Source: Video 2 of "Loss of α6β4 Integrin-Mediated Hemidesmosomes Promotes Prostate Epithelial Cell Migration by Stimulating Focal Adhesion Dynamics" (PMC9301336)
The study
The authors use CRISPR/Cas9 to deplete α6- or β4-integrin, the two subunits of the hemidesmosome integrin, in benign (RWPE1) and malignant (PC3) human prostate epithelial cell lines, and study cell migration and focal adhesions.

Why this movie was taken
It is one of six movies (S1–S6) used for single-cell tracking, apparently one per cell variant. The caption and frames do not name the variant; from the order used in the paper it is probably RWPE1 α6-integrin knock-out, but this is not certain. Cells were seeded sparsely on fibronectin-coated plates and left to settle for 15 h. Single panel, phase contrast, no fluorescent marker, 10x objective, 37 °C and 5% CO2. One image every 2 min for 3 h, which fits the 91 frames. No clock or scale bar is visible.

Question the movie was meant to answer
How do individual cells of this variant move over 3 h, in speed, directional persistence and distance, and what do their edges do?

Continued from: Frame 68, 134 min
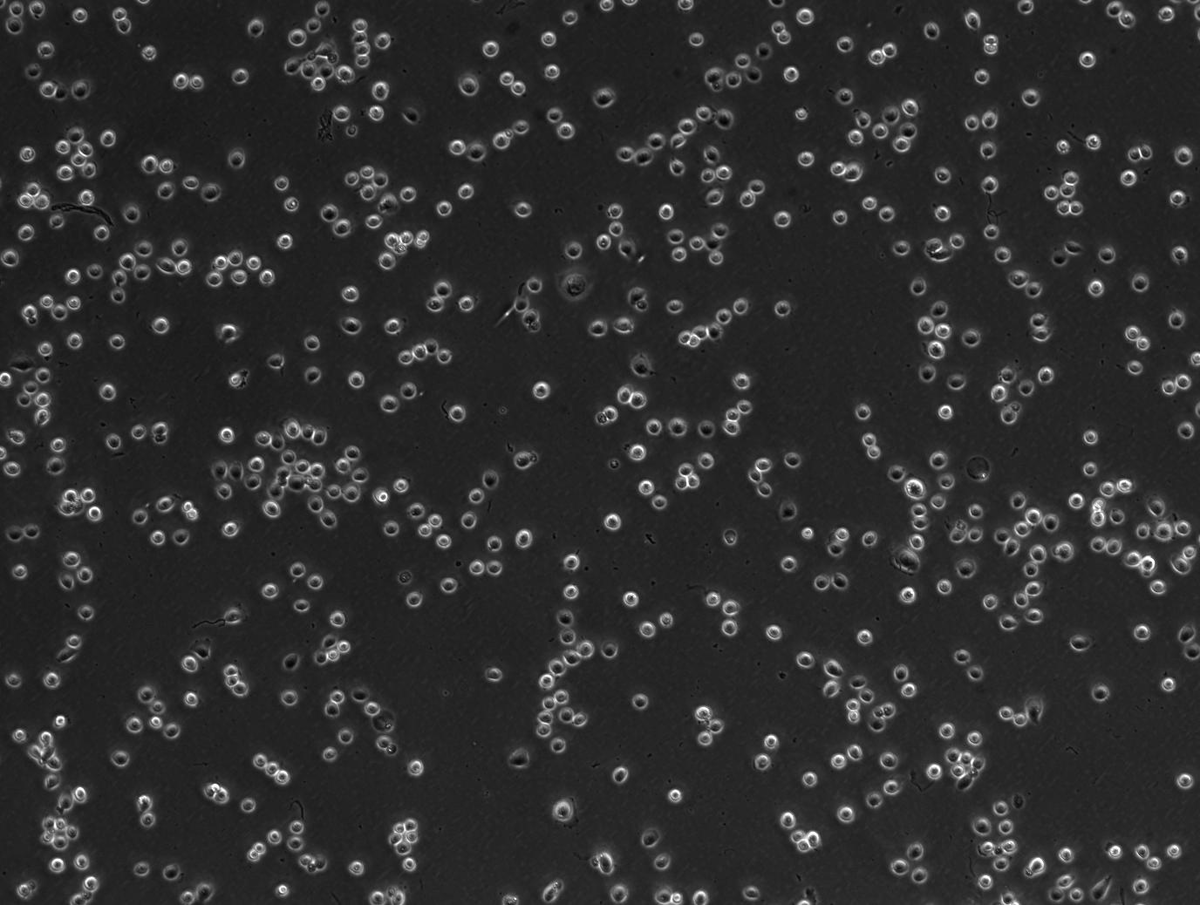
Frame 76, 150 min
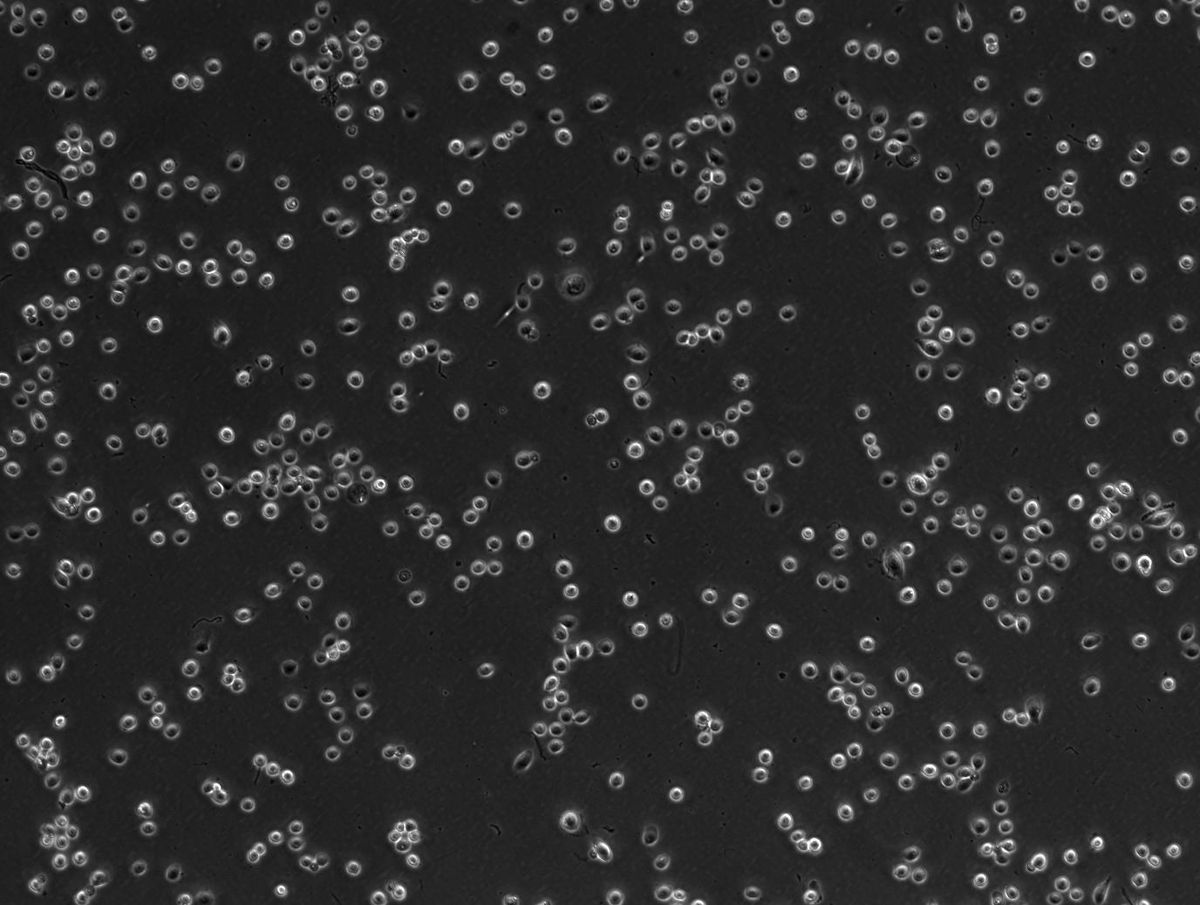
The cells keep crawling independently, mostly by less than a diameter, and some spread rapidly into long shapes. In the upper right cluster a rounded cell stretches within a few minutes into a narrow spindle, at its longest around 144–148 min. On the far side of the crowded region another rounded cell flattens from about 136 min into a broad spindle with ruffled margins, while one at the lower end of the central chain becomes oblong. Compact cells can therefore spread on this fibronectin in about 10 min, so roundness need not mean that they cannot adhere.

In the crowded region, the broad-fronted cell is round at first, then upright by about 140–144 min. It slows, advancing about half a diameter, with its skirt on the leading side and its axis across the path. The neighbouring chain loosens at the same time, so altered contact could have helped set its shape.

Away from the crowd, a bright round cell elongates at 136 min and is two-lobed by 138 min, a further division.

The speckled bright cell still shows no cleavage. The teardrop and central flat cells stay anchored. A dark granular body crosses many cell diameters into the compact island, too fast for crawling, so it is probably floating.

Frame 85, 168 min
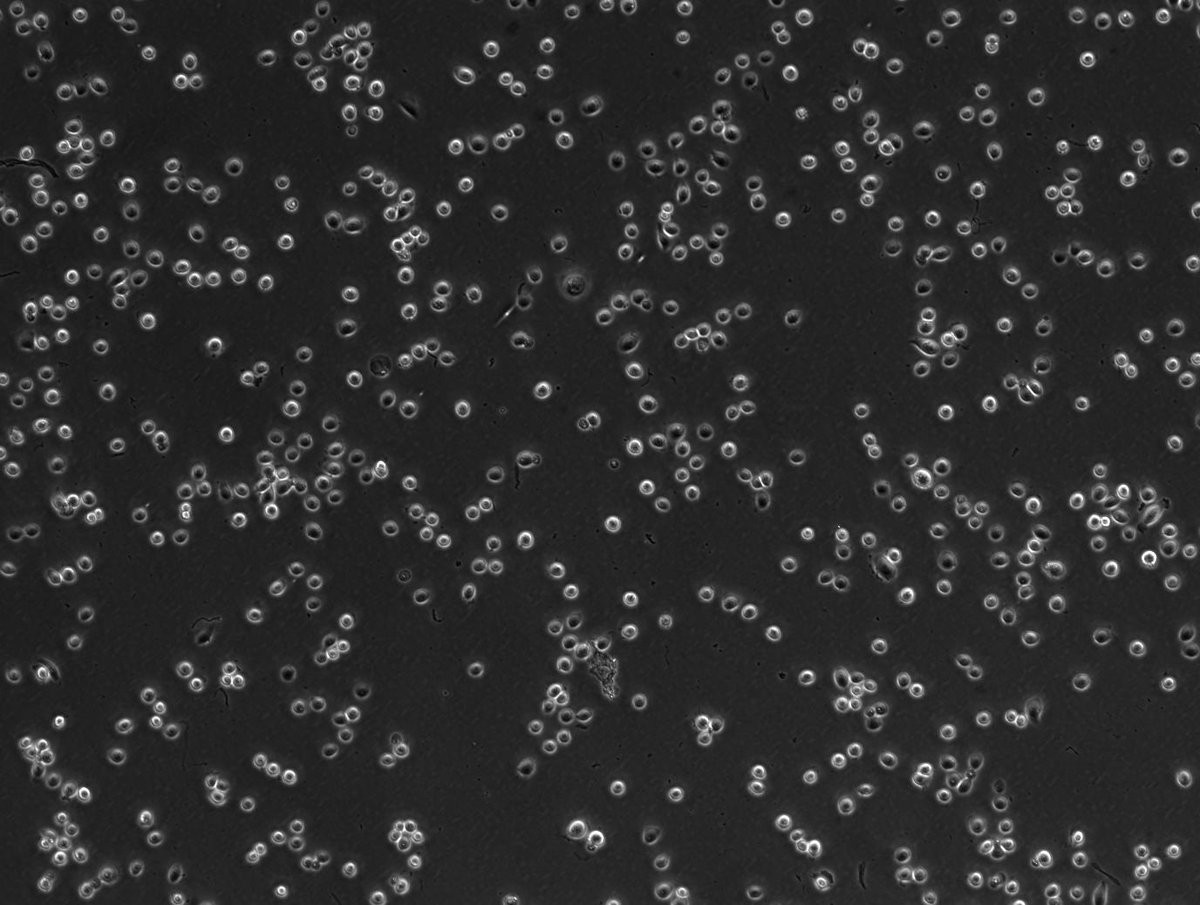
The long shapes built earlier now diverge in fate. The spindle in the upper right cluster widens into a fan with a ragged edge by about 152–156 min, turns crosswise near 164 min and is a round cell by 168 min, displaced by about a diameter. It has thus gone from round to spindle to fan and back within half an hour, probably as a strong protrusion was reeled in by contraction. The broad spindle on the far side of the crowded region instead keeps an elongated, ruffled body, and the oblong cell at the lower end of the central chain is a shorter oval almost in place. Adhesion probably matured in some cells and not in others. The broad-fronted cell in the crowded region has slowed to about half a diameter, and looks smaller by 168 min with a bright neighbour against it; contact or overlap could contribute.

Cell-cell contacts can be loose. Just right of the central chain, a tight trio spreads into a line over about 18 min, each member shifting only about a diameter, and the compact island opens up locally. Weak cohesion fits this, but only one variant is seen.

The large granular clump enters quickly, then lingers beside the central chain from 160 min, perhaps snagged, while most cells there stay attached. The speckled bright cell still shows no cleavage, and the teardrop and central flat cells remain anchored.

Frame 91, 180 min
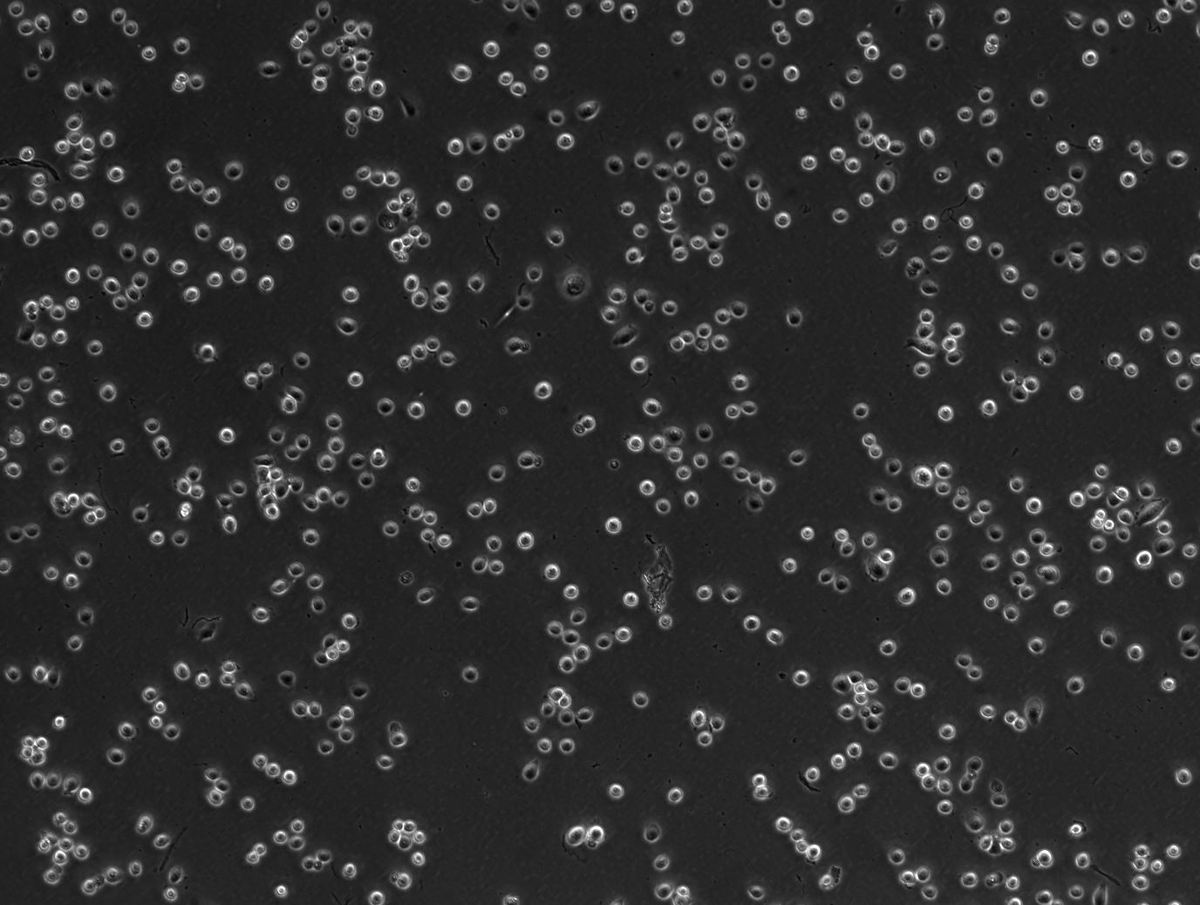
The cells end the 3 h as they began, mostly compact and crawling independently, typically by well under a diameter in these 12 min. Cells can still build an axis: just beyond the central flat cell, an oval cell lengthens into a broad, slanted spindle by about 174–176 min and holds that shape to the end, almost in place. New protrusion probably anchored both ends, but without a dominant front the pull stays balanced.

The large granular clump stays beside the central chain until about 172 min, then turns and drifts away. The nearby attached cells keep their places, so it was probably only lightly snagged and their matrix adhesions held. The thin-walled round body drifts about ten diameters, too fast for crawling.

Low in the central region, two large bright cells that approached each other from separate places now lie pressed together. Such a pair looks like a late division but is a meeting.

The speckled bright cell never shows cleavage, so mitosis remains unproven. Overall, this variant is slow and varied: some cells hardly move, while others crawl several diameters on smooth, gently turning paths as their outlines change. Comparison with a confirmed control is needed to attribute any of this to integrin loss.

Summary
These prostate epithelial cells, probably RWPE1 lacking α6-integrin, crawl slowly and individually on fibronectin. In such cells, actin protrusion and focal adhesions on the remaining integrins normally supply traction, while myosin retracts edges. None of these molecules is visible here.

At 0 min most cells are compact with thin skirts, and no wave of spreading follows. Over 20 min the typical cell shifts about a quarter of a diameter and the fastest tenth nearly one, without shared direction. Over 3 h the typical net displacement is about one and a half diameters, and the fastest tenth pass four, while many cells hardly move.

Shape changes often accompany travel. A broad-fronted cell in the crowded region crawled about six diameters in 80 min with a ruffled skirt ahead and, for much of the way, its long axis across its path. It then turned after meeting neighbours and crawled about four more. A spindle beside the open central area went several diameters along a curved path. Others, such as the teardrop cell, stayed polarised without travelling. About a dozen cells divide. Drifting strands, clumps and round bodies are not migrating.

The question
Largely, in relative units. Tracks of several hundred cells give a typical path speed near one diameter per hour, from about a quarter to over two between the slowest and fastest tenths. Among moving cells, direction is well kept over 20 min (correlation about 0.76), partly over 1 h (0.36) and weakly over 90 min (0.2). Paths are thus persistent for tens of minutes, then bend. Crowded or fast cells are more often lost from tracks, so speeds may be underestimated. Edges are mostly narrow skirts, but the larger cells show ruffled, lamella-like margins; adhesions are not resolved. In two companion movies of similar-looking cells, tracked identically, Video 1 kept direction longer (0.50 at 1 h) and Video 3 less (0.09). Video 1 is probably the control, but the variants are unconfirmed and there is one field each. Without a scale bar the movie gives no absolute speed, and alone it shows no effect of integrin loss. Other work reports that losing hemidesmosomes speeds focal-adhesion turnover and promotes migration (reviewed in PMC9818203).

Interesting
First, stillness is linked to division. About a dozen round cells cleave between 24 and 138 min, three within 24–28 min. Of seven whose last 40 min before cleavage could be followed, six moved less than a quarter of a diameter, against a typical half. The divisions are clear; whether mitotic rounding explains the stillness needs a histone reporter. Not every bright pair is a division: two bright cells low in the central region met between 134 and 180 min.

Second, motility seems split. A group of four cells in the upper right and several single cells keep their sites from 0 to 180 min while others rearrange. Cell-cycle stage may explain some, stronger adhesion or incomplete knock-out others. Tracking followed by staining the same cells for paxillin, β1- and α6-integrin would help.

Third, the broad-fronted cell's turn at about 90–96 min followed contact with neighbours, and its ruffled skirt then faced away. Contact inhibition of locomotion or spontaneous turning could explain it. Scoring many collisions in sparse culture, with a Rac activity reporter, would discriminate.

